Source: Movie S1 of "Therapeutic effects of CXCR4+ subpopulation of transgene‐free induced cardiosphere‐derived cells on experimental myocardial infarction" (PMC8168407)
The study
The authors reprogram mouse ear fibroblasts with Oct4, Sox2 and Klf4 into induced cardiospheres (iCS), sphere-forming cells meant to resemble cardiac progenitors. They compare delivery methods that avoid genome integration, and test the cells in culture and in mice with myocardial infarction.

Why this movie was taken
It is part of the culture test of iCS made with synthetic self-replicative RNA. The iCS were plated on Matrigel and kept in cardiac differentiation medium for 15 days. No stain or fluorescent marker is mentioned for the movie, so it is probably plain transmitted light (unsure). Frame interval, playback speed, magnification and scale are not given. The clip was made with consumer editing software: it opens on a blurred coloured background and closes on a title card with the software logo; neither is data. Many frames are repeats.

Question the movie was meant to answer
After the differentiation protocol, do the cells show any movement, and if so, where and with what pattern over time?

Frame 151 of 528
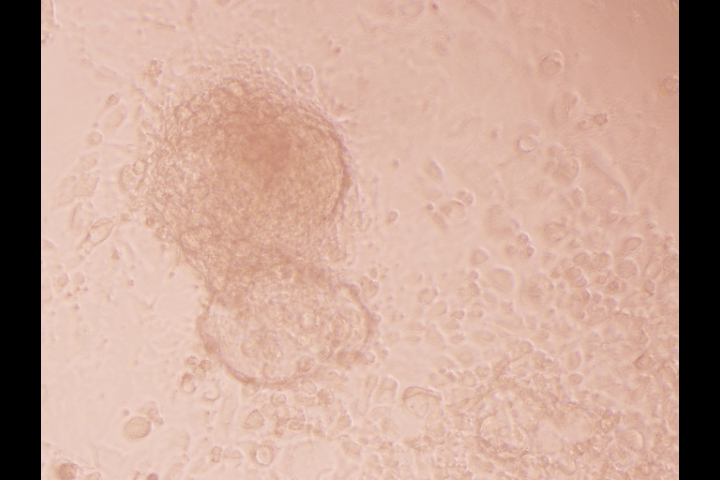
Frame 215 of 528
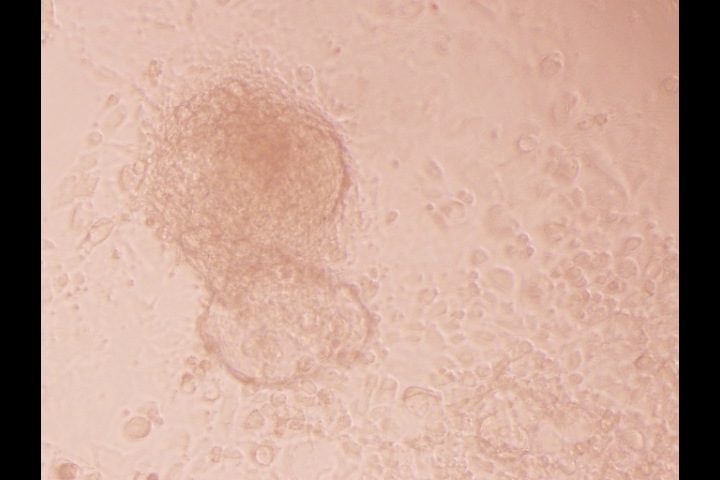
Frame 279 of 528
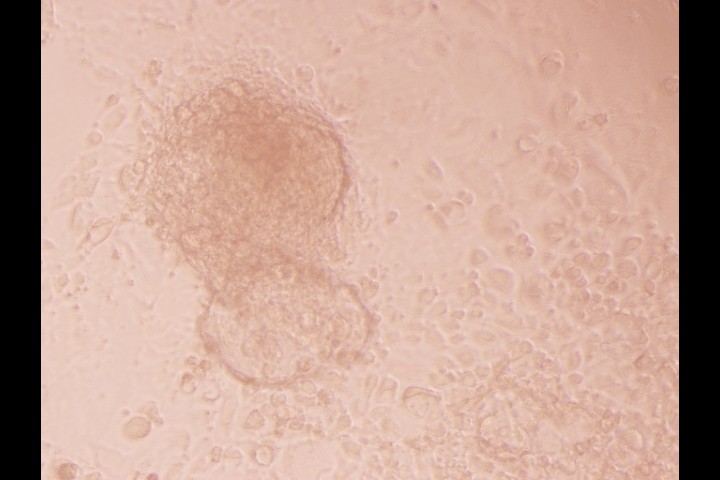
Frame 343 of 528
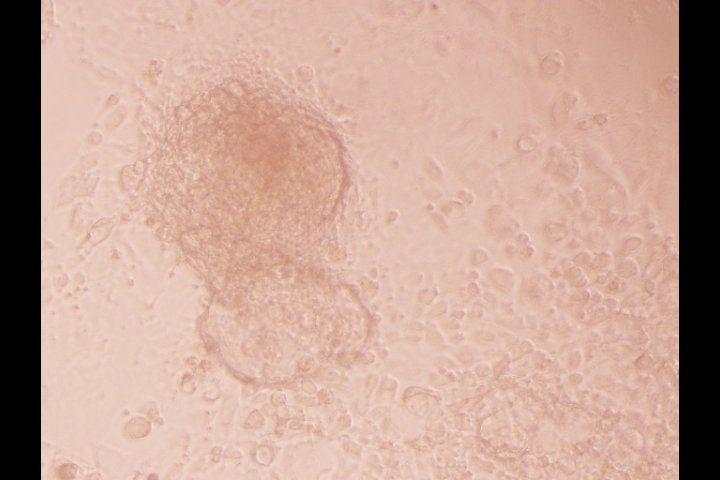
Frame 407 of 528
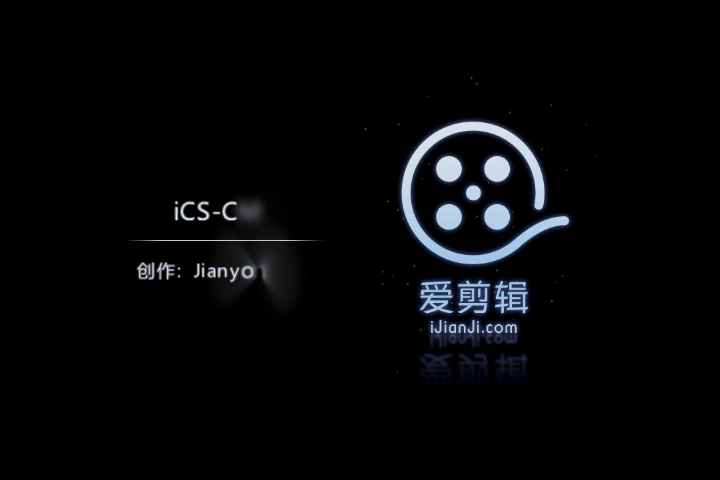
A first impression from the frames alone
One cluster contracts four times and returns to the same outline each time. Seen: the cluster's edges draw inward over about three frames, release over roughly three times as long, and return to the resting outline, with onsets near 175, 235, 317 and 375. The last falls in the fade and is partly covered by lettering. Distant cells stay still and sharp, which argues against stage drift or refocusing. Known: calcium-triggered sarcomere shortening gives a fast pull and slower release, whereas fibroblast tension changes slowly. Inference: joined, muscle-type cells fire together. This answers the movie's question, but motion alone does not separate cardiac cells from skeletal or smooth muscle derivatives.

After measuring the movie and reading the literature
Heart-like cell cluster beats four times
In the one cell clump filmed, made from reprogrammed mouse ear fibroblasts, the clump pulls inward and relaxes more slowly four times in the same way while cells far from it stay still; the paper already says these cells form beating clusters and cites this movie for it.

What cannot be tested comes first. The clip holds one cluster, with no stain, calcium or voltage signal, no fibroblast control and no time base. It can show that the clump contracts, but not which cells contract or whether they are electrically joined.

Within that limit, the clump beats. Four of four events were found by a threshold search, starting near frames 174, 234, 316 and 374. In each, the edges move inward and return. The ragged left side moves most, about 3.8 pixels; the neck about 3.1, the top 2.8, the core 2.3, and the lobe and right edge about 2 or less. Sizes repeat closely, and the movement pattern of the first three beats correlates at 0.99 or more. Before each later beat every region is back within 0.07 pixel.

Release takes longer than the pull in 22 of 22 measurable region-beats, but the median ratio is about 2, not the 3 the first reader gave, and in the core it is only 1.2 to 1.7. The pull lasts one to three distinct images, so these ratios are coarse.

Simple artefacts were tested. My first tracker failed a control, so I replaced it with one that recovers known shifts in every region. In the three clear beats, cells at lower right move 0.04 pixel or less. Some background does move: about 0.1 pixel at lower left, 0.2 at upper right and 0.35 beside the cluster at upper left. Being strongest next to the cluster suggests a pull through neighbouring cells or gel, which is inference. Sharpness is unchanged, and no beat is a copied segment. In the fade, the fourth beat keeps its full size in the top and lobe, but most background regions are unusable.

Fast shortening with slower relaxation is established behaviour of heart muscle clusters. The paper supplies marker staining, spontaneous action potentials and calcium spikes from other cells of the same protocol, so a cardiac reading is likely. I found no skeletal or smooth muscle test in its text, and only about 28% of cells were alpha-actinin positive, so parts of the clump, such as the lobe, may be dragged passively. All regions start together within the sampling, which fits joint firing but does not prove it.

The paper states that these cells 'could form beating clusters' and cites this movie. None of the figures viewed plots its motion; Figure S1 was not supplied. Similar clusters are known from other reprogrammed cells. The finding is real, ordinary and already stated. Regional differences in pulse width repeat, but attachment or viewing geometry would explain them.

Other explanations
1) Stage drift or refocusing: tested and excluded; lower-right cells move no more than 0.04 px in 3 of 3 clear beats, sharpness is unchanged, flow converges. Small background movements of 0.1-0.5 px do occur; they are larger beside the cluster (upper left) than far from it, as a pull through cells or gel would give (inference). <1%.
2) Looped or spliced footage: no copied beat images and unequal intervals. Speed changes cannot be tested. About 2%.
3) Skeletal or smooth muscle derivatives: not separable by motion. My text search found no myogenin, troponin, connexin or smooth muscle test in the paper. About 10%.
4) Fibroblast tension or fluid disturbance: brief repeated pulses with full return argue against it; no fibroblast control movie exists. <1%.
5) External pacing or touch: none seen and none mentioned in passages read; uneven timing argues against it. About 1%.

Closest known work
Nearest: PMC8168407 itself (opened): same cells, same movie, beating stated. What is left as new is only the measured size, timing and return of the motion, which is description of a stated result.
PMC3505546 (opened): mesenchymal stem cells reprogrammed with Oct4, Sox2, Klf4 and c-Myc give spontaneously beating regions, with a video; differs in start cell and in passing through pluripotency.
PMC6811548 (opened): synchronised beating clusters of fibroblast-like cells around guinea pig sinoatrial node cells; no factor reprogramming.
PMC10643565 (opened): optical-flow measurement of contraction and relaxation in human iPSC cardiomyocyte clusters; same kind of measurement, other cells.
PMC3984432 (search result only): video analysis of single beating iPSC cardiomyocytes.
The authors' earlier iCS paper (their reference 10) was not found by search.

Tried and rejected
The first tracker (phase correlation) failed its own control in the two lower background regions and read lower than the second tracker in the left, neck and top regions; all sizes and timings above now come from the tracker that passed. My earlier statement that the right edge releases first is withdrawn: it holds for half-width only, not for the 10% point. The first reader's 'roughly three times' for release is not upheld; the median is about 2. A conduction delay was sought from onsets: within each beat the regions start within about 0.8 file frame of each other, below what the sampling resolves. Core and neck release in beat 4 could not be measured because of fade and lettering. Real-time rate was not given because the frame rate is unknown.

